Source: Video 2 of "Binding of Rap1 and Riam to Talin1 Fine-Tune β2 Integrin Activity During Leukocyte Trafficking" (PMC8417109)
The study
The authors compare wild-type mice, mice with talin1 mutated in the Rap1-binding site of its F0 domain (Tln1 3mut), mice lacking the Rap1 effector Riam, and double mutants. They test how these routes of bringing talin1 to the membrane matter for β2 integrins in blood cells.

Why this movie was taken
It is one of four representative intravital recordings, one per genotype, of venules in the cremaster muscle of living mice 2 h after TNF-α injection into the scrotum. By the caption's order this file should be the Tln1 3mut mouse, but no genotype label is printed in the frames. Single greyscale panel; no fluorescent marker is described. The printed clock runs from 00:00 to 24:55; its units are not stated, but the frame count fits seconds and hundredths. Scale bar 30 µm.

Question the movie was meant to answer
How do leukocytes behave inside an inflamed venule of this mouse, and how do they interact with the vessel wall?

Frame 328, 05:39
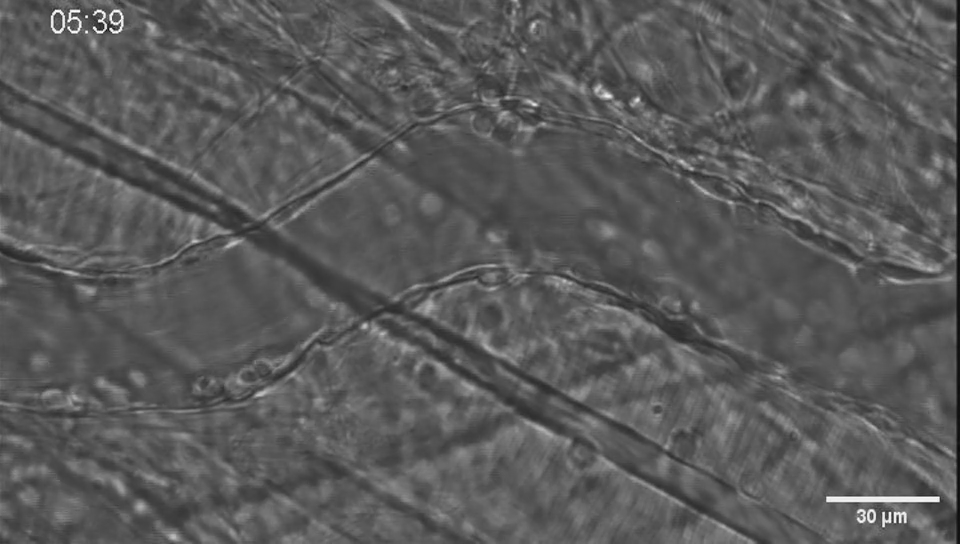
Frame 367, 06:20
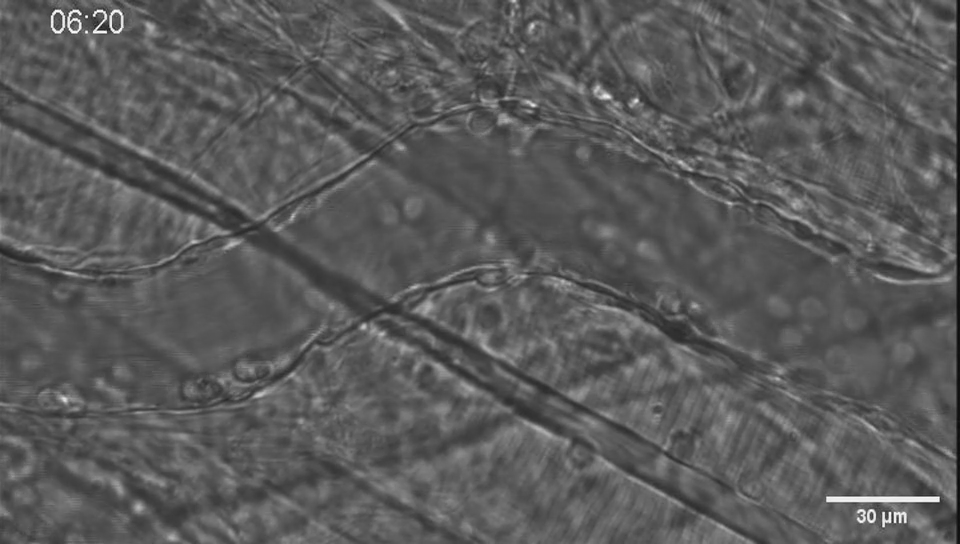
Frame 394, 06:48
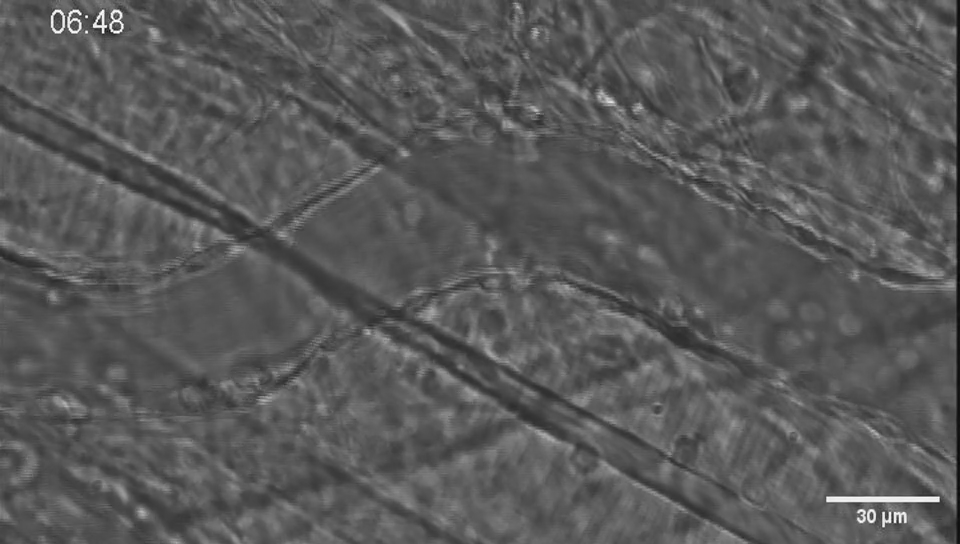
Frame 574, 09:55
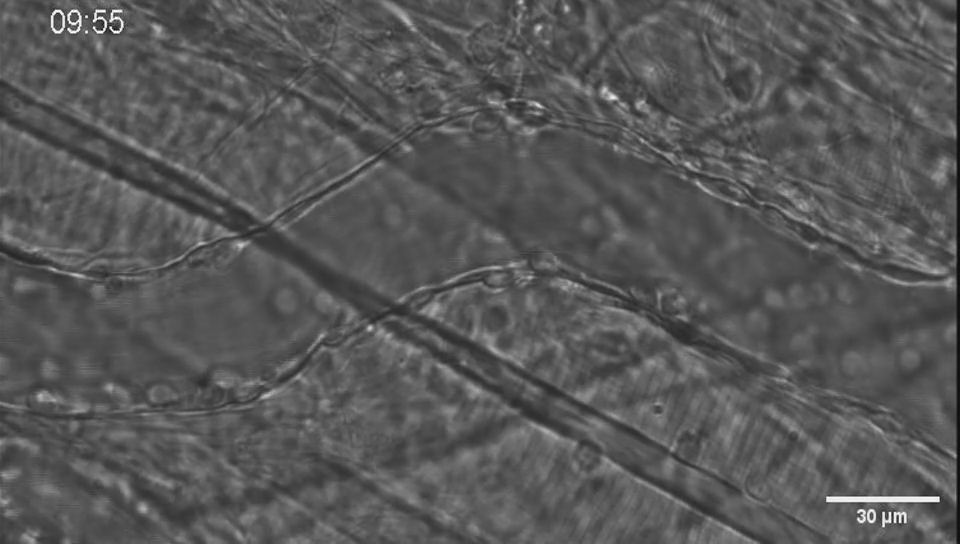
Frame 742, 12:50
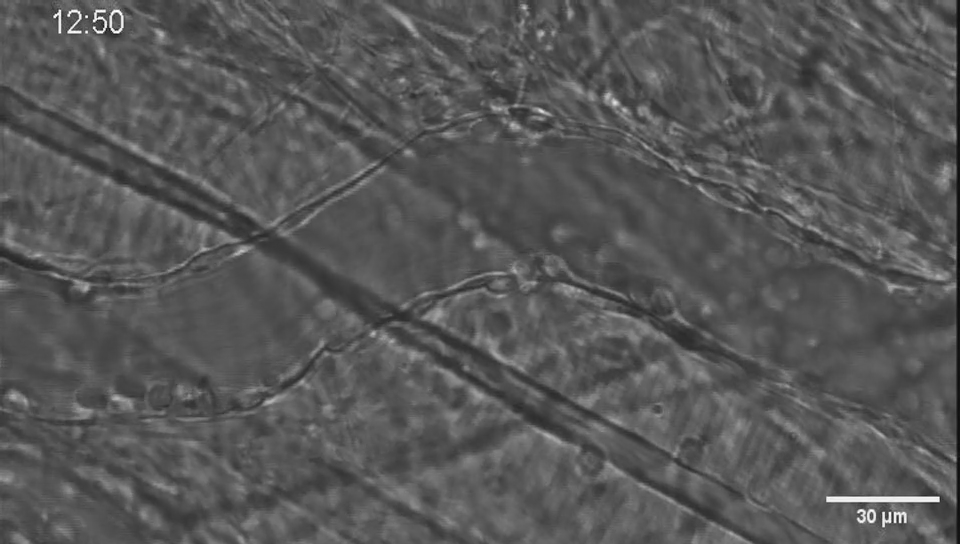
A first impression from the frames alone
Several leukocytes slip on the same short stretch of upper wall, suggesting a local low-grip zone. Seen: the notes treat the upper-wall skips as separate events, but they share a place. Cells roll slowly beside the crossing strand, then jump toward the trough at 04:58-05:11, 09:24-09:55 and 21:13-21:45. The pair beside the strand loosens there again by 23:15. At 04:58, 09:15 and 21:20 the cell about to slip, or just slipping, sits on nearly the same piece of wall. These are probably different leukocytes, because they are separated by many seconds of downstream travel. Inference: if position rather than cell state sets the slip, the stretch may have fewer selectin or ICAM-1 ligands, or higher shear where the wall bends or the strand presses on the vessel. Slips would then not directly read out weak talin1-integrin coupling. Established: endothelial ligand density and local shear both affect rolling speed.

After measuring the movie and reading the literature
White blood cells slip at one wall spot
In one inflamed mouse vein, five of seven white blood cells followed along the same wall sped up sharply on the same roughly 13 µm stretch at the inside of a bend, which suggests, without showing the cause, that place as well as cell state affects how fast a cell rolls there.

Two decisive tests are missing. Nobody imaged adhesion ligands or near-wall flow in this segment, and no wild-type cells rolled in the same vessel. What follows is about place, not cause.

Along the upper wall, leukocytes roll slowly past the crossing strand and then dash forward at nearly one spot. Five of seven tracked cells do so, at frames 289, 565, 697, 1237 and 1336, with speed peaks within 4.5 µm of each other. The positions hold when the hand-drawn guides are jittered. Speed is 4- to 14-fold that just upstream, or 2.4- to 11.6-fold that on the rest of the path. The first reader listed three; it missed one, and its 'loosening pair' is a trailing cell slipping past a slow one.

Much speaks for caution. Two of seven cells cross without speeding up. With them included and any window allowed, the clustering is borderline (p = 0.047). The stretch was chosen after looking, in one vessel. A second site upstream catches two tracked cells within 1 px, but a faint band crosses it slowly. In the other movies shared slow places are seen only by eye, in two of three, and the automated test failed its control.

Artefacts do not account for it. Tissue jerks are no larger around the slips than at random times (p = 0.42), and the cells stay beside the wall. One slip, C, does coincide with raised change along the lower wall.

Why there? The peaks sit beside the inner crest of a bend, after a shallow pocket. Simulations place higher shear on that side, varying around the circumference, so the slow crossers may lie at another depth; this is inference. But the narrowest point is slow, the second site is straight, and narrowing alone is too weak. Two curved-vessel studies also report more adhesion, not slipping, at the inner wall. A less adhesive patch is therefore nearly as likely, and cell state or chance is not excluded. Tether rupture may start a slip without choosing its place.

The source paper's Fig. 2A shows rolling velocities without wall position. The nearest opened work, PMC6503071, already gives the flow principle; what remains new is one in vivo example, and a caution about averaging rolling speed across this wall.

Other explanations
1. Low-grip patch of selectin/ICAM-1, perhaps one endothelial cell or its border (about 30%). For: sharp start near a visible step in the wall line at x about 158; long fast run; second site on straight wall. Against: 2 of 7 cells cross slowly, though perhaps on another face. Needed test: ligand staining, not possible here.

2. Cell state (weak talin1-integrin coupling) or chance clustering as sole cause (about 20%). For: genotype by caption order; 2 of 7 do not slip; scan-corrected p only 0.047; slips elsewhere too. Against: five peaks within 4.5 µm. Weak coupling may still amplify a place effect. Needed test: same vessel in wild type, not possible.

3. Tether breakage. Gives forward microjumps. It may be how a slip begins, but does not itself choose a place. Tethers are not resolved here.

4. Strand pressing on the vessel (about 5%). Against: cells are slow beside the strand and slip about 20 µm downstream.

5. Flow surge or tissue jerk (about 5%). Jerk tested: steps around slips no larger than random, p = 0.42. Surge only indirectly tested: lower wall unremarkable in four of five slips, but high for C.

6. Focus or projection (about 5%). Against: cells stay beside the wall and in view in the frames shown. Depth itself is not measured.

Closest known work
Nearest: PMC6503071 (opened), simulated microvessels with higher wall shear on the side of higher curvature and variation around the circumference. Same: geometry. Differs: no rolling leukocytes. What is left as new is only a single-vessel in vivo example of successive cells speeding up at one such place.

PMC11163055 (opened): simulated tumour cells in curved 20 µm vessels; velocity and wall shear peak at the inner wall. Differs: predicts more adhesion there, which speaks against a simple shear reading.

PMC6107195 (opened): NB4 cells adhere more to the inner wall of a 2 mm curved model. Also opposite in direction; large channel, high Reynolds number.

PMC4928115 (opened): tether breaks give microjumps of rolling neutrophils. Differs: not tied to a place.

PMC4396399 (opened): P-selectin-dependent rolling in mouse cremaster; passages read show no speed map along the wall.

PMC8671278 (search hit, not opened): curvature and platelet adhesion, simulated.

Lead from memory, not found and not tested: older cremaster work relating local wall shear and P-selectin distribution to rolling.

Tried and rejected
Automated kymograph slope with split-half test: it read low speed at the known slip, so it failed its positive control and is not used, including its values for other movies. Tissue jerk as trigger: no excess, p = 0.42; the single-step percentiles in a check looked high only because a five-frame maximum was compared with single frames. Global flow surge: only C shows high lower-wall change. Lumen narrowing alone: narrowest point is slow. Conversion to µm/s at an assumed 24 fps was plotted but is not relied on. Literature searches returned little on rolling speed along a wall.

